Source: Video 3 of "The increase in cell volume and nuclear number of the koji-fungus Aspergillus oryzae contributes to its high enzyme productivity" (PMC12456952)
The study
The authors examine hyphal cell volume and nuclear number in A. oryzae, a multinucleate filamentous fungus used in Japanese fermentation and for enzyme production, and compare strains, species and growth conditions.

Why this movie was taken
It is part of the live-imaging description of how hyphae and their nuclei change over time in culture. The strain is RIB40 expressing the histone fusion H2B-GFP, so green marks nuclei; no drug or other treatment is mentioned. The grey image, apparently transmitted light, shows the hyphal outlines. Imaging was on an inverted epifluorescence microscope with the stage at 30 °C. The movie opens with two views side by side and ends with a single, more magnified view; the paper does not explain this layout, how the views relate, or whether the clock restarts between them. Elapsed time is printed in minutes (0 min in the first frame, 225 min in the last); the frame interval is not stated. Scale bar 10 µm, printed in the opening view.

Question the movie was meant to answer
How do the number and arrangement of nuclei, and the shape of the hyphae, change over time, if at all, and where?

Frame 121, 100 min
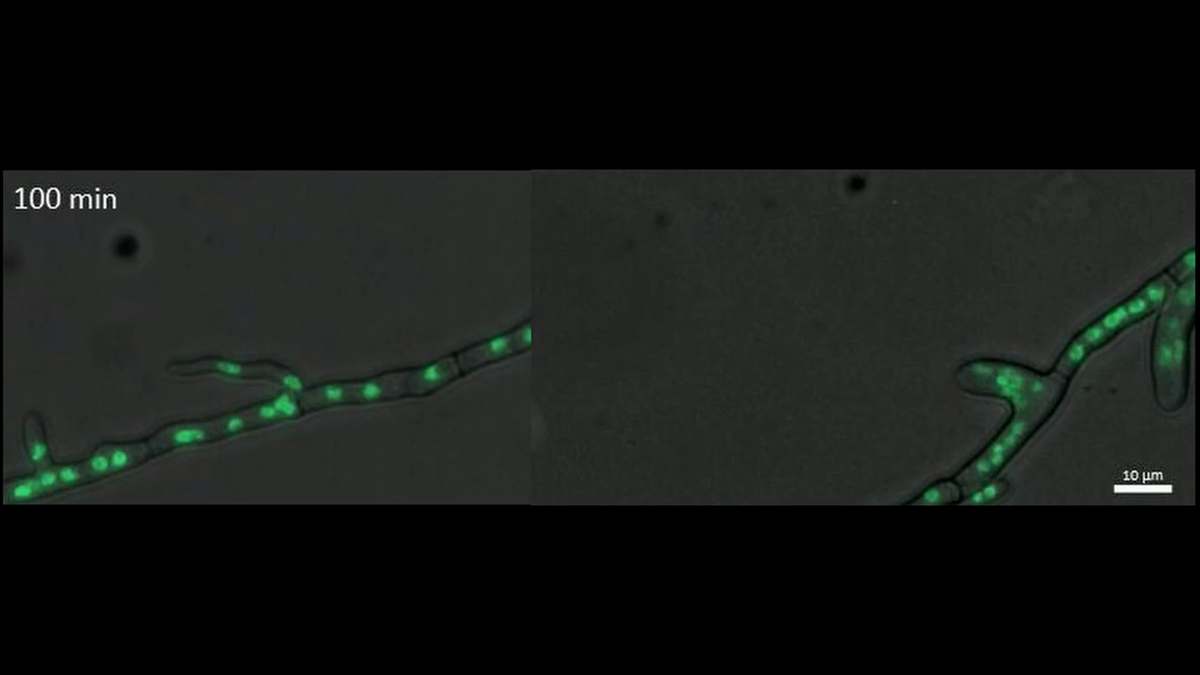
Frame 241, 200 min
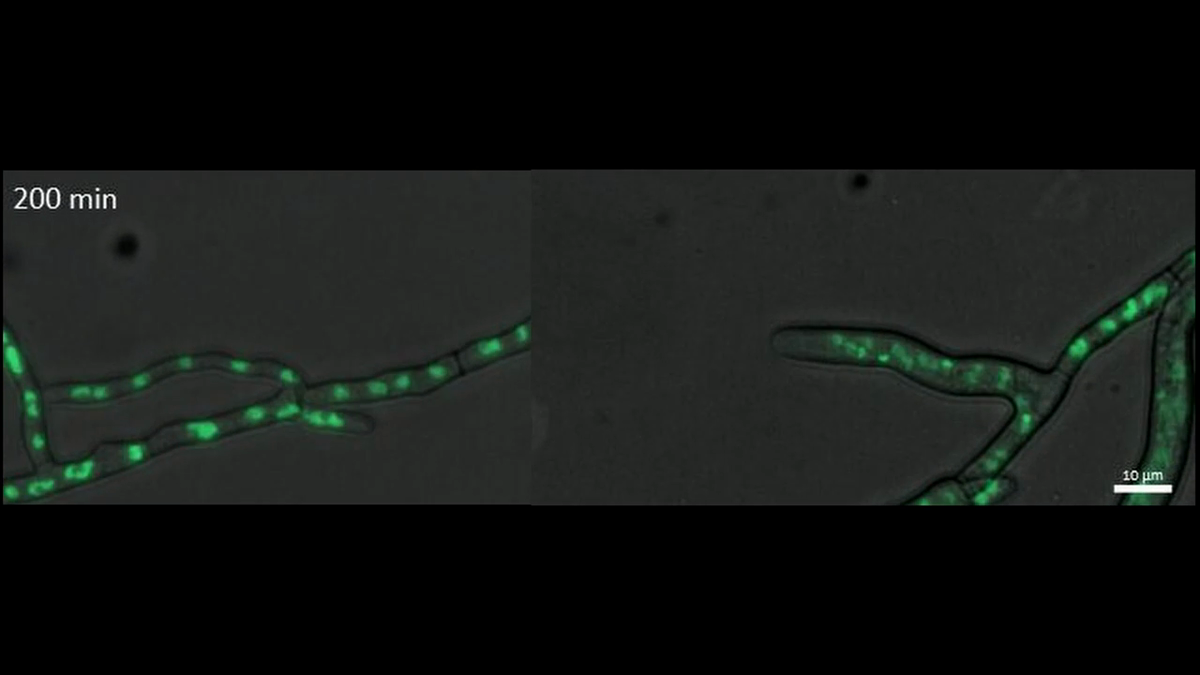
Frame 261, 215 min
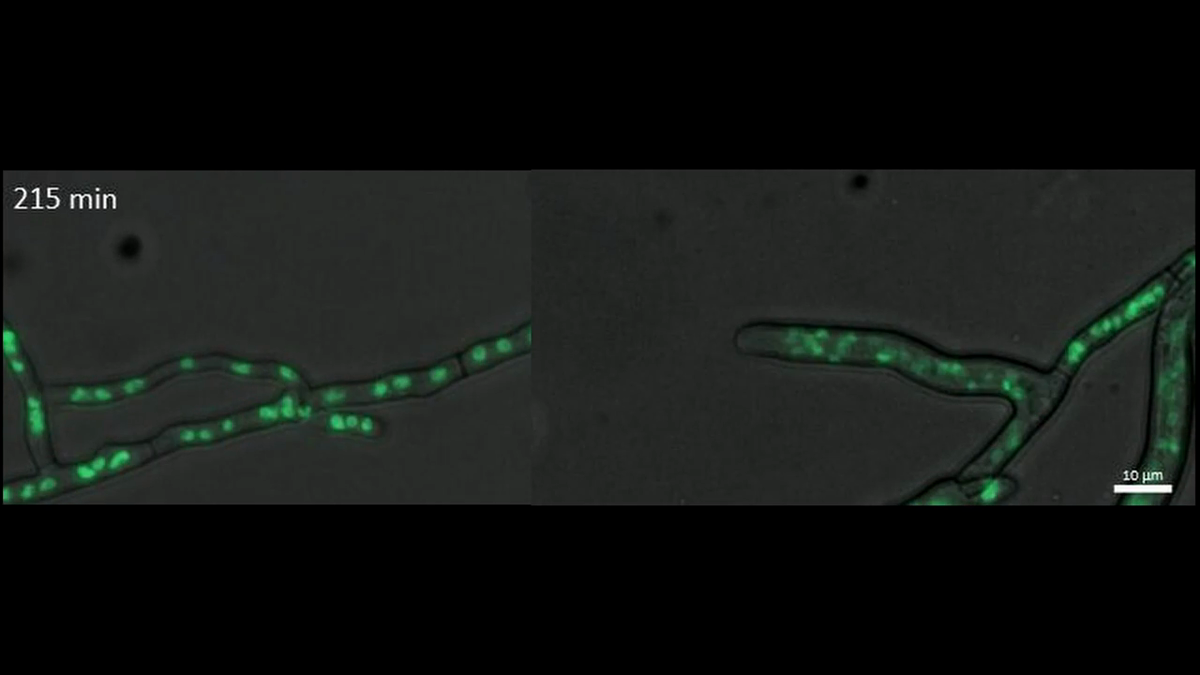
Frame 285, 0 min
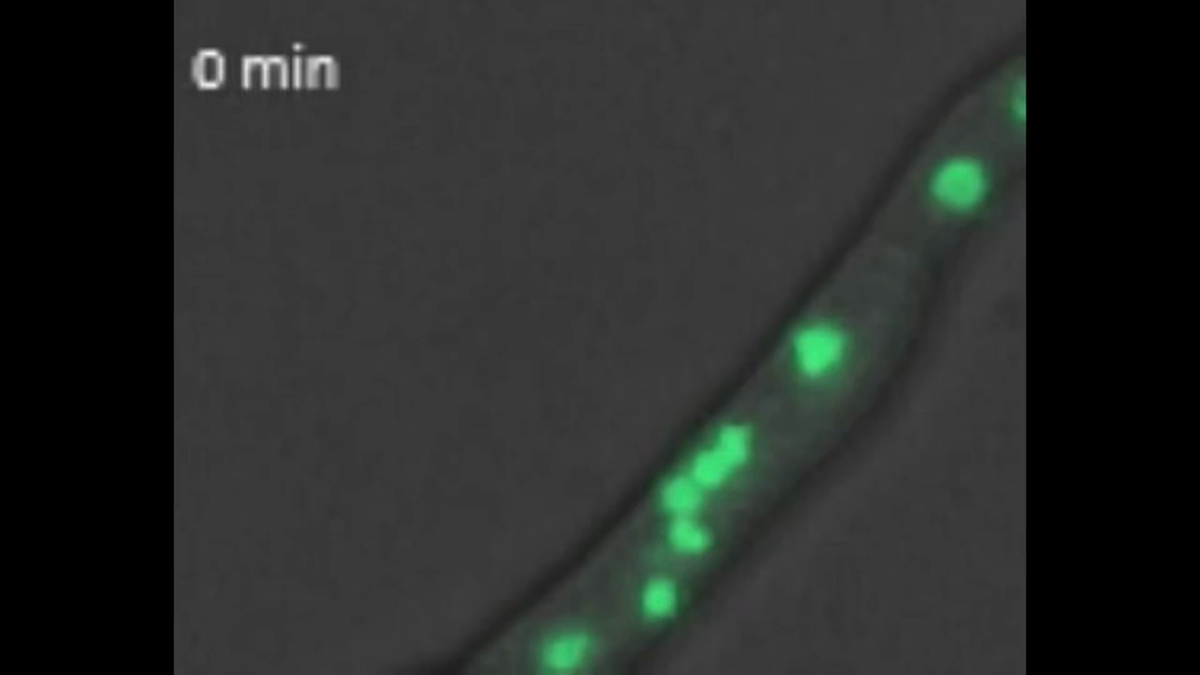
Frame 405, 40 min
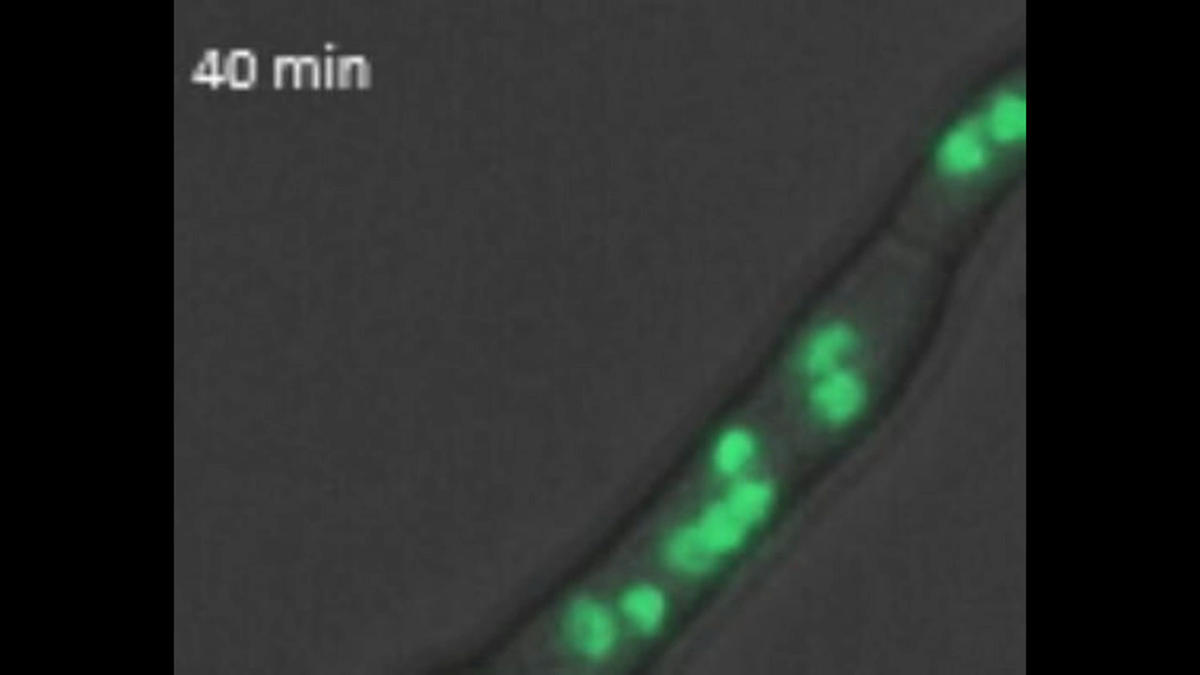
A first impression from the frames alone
A slender parent makes a branch wider than itself, crowded with nuclei, while another hypha of the same strain makes thin single-file branches. Seen: a parent about 4-5 µm wide with about eight nuclei gives a branch about 6 µm wide with nuclei several abreast, and about 16-18 nuclei are then in view. Over the same clock, the first hypha makes a 2-3 µm branch with about six nuclei in single file. A second broad tube near the second hypha has the same crowded form. Inference: this looks like a local switch to a wide, nucleus-rich hyphal state made at a branch point, rather than gradual thickening of an existing tube, because the parent wall elsewhere keeps its width. Whether the states are discrete or a continuum cannot be told from two hyphae.

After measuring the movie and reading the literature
Koji fungus grows wide branches from thin threads
In two of seven branchings seen from the start, a thin thread of koji fungus grew a side branch wider than itself, with nuclei several abreast, while the filmed old thread kept its width; the paper itself reports this as a main result.

What the movie cannot test comes first: the cause of the wide branch, and whether wide and thin are two discrete states. No perturbation is shown and too few branches are in view.

What is seen is clear. In the second hypha a tube of 3.9-4.6 µm makes a branch of 6.3-6.7 µm, while the first hypha makes branches of 2.5-3.7 µm from parents of 3.8-4.1 µm. Away from the branch the old tube stays at 4.5-4.7 µm for 215 min. The site swells locally, then a broad tip grows out. Nuclei visible in the magnified field go from 6-8 to about 14-17, and lie several abreast; the thin branch has six in single file.

Across Videos 2 and 3, 2 of 7 branches with a visible origin on a thin parent are wider than that parent. In Video 2 one thin parent makes one broad and two thin branches, at different times, so the difference does not simply belong to the parent.

Several measurements narrow the reading. The young branch widens a little after it forms, 6.0 to 6.8 µm near its base. The magnified view is the same hypha with a clock that starts 60 min earlier, so it is no replicate. Crowding is per length; per volume the nuclear GFP is if anything lower in the broad branch (3.9 against 12.8, one branch each), which widefield optics and display saturation leave uncertain. Video 2 parent width could not be measured reliably.

The interpretation, wide hyphae made at a branch point and not by thickening of old tubes, is supported for these two events and is the paper's own section headline, citing this movie. Figure 2B is this hypha, 2C-D show nuclear increase and both kinds of branch, and 2F the widths over time. Figure 6A and the Discussion propose wall loosening and turgor at the branch site. An earlier paper from the group reported widening and nuclear increase over days.

Discrete or continuous is open: Figure 2F is two-peaked at 40 h, but has a 6 µm peak at 60 h, and the branch filmed here lies between the paper's thin and thick classes. The finding is right and already reported; paired widths and the clock offset are all that is added.

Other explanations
Gradual widening of existing tubes: against, the parent away from the branch is flat; for, local swelling at the site and a small widening of the young branch. About 0.03 as the main explanation.
Continuum of branch widths rather than a switch: for, tubes of 2.5, 3.0, 3.7, 6.5 and 9.1 µm in one movie and the 6 µm peak at 60 h; against, empty 6-7 µm bins at 40 h. About 0.5.
Difference between parents or places in the colony: against, one parent in Video 2 makes one broad and two thin branches, although at different times (broad by 300 min, thin at about 540 and 780 min). About 0.1.
Flattening in a shallow chamber: the 2D device is 4-5 µm high, but its use for Video 3 is not stated, and 7.6-8.2 µm hyphae are also seen by electron microscopy. May alter the number, not the sign. About 0.05.
Different magnification of the two opening views: branch/parent ratio needs no scale. About 0.03.
Position beside a septum decides the width: against, the thin branch also starts beside a septum. About 0.05.

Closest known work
PMC12456952 (source, opened): same hypha and same claim; nothing of the main finding is left as new. What I add is only the paired widths, the 2 of 7 count and the 60 min clock offset. PMC7275602 (Yasui 2020, opened, passages): same species and group; nuclear classes I-III, widths 3-6 µm at 24 h and 3-12 µm at 72 h, class III usually thicker; origin of thick hyphae by branching not in the passages read. PMC6972715 (not opened, start of abstract only): A. oryzae hyphae differ in transcription and translation, a different property.

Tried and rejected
Closeup as an independent case: rejected, same hypha. Automatic count of the broad branch in the small opening view: gave 9, missed clustered nuclei, not used. Video 2 thin-parent width: wall-minimum profiles failed (0.5-3.8 µm, caught on nuclei) and the outer-edge rule is noisy (1.7-4.6 µm), so only 'thinner than its broad branch' (5.8-8.5 µm by the two rules) is claimed there, from the pictures; parent constancy is measured in Video 3 only. Loss of nuclei from parent to branch (187 to 73 GFP per µm): different stretches and moving nuclei, not claimed.

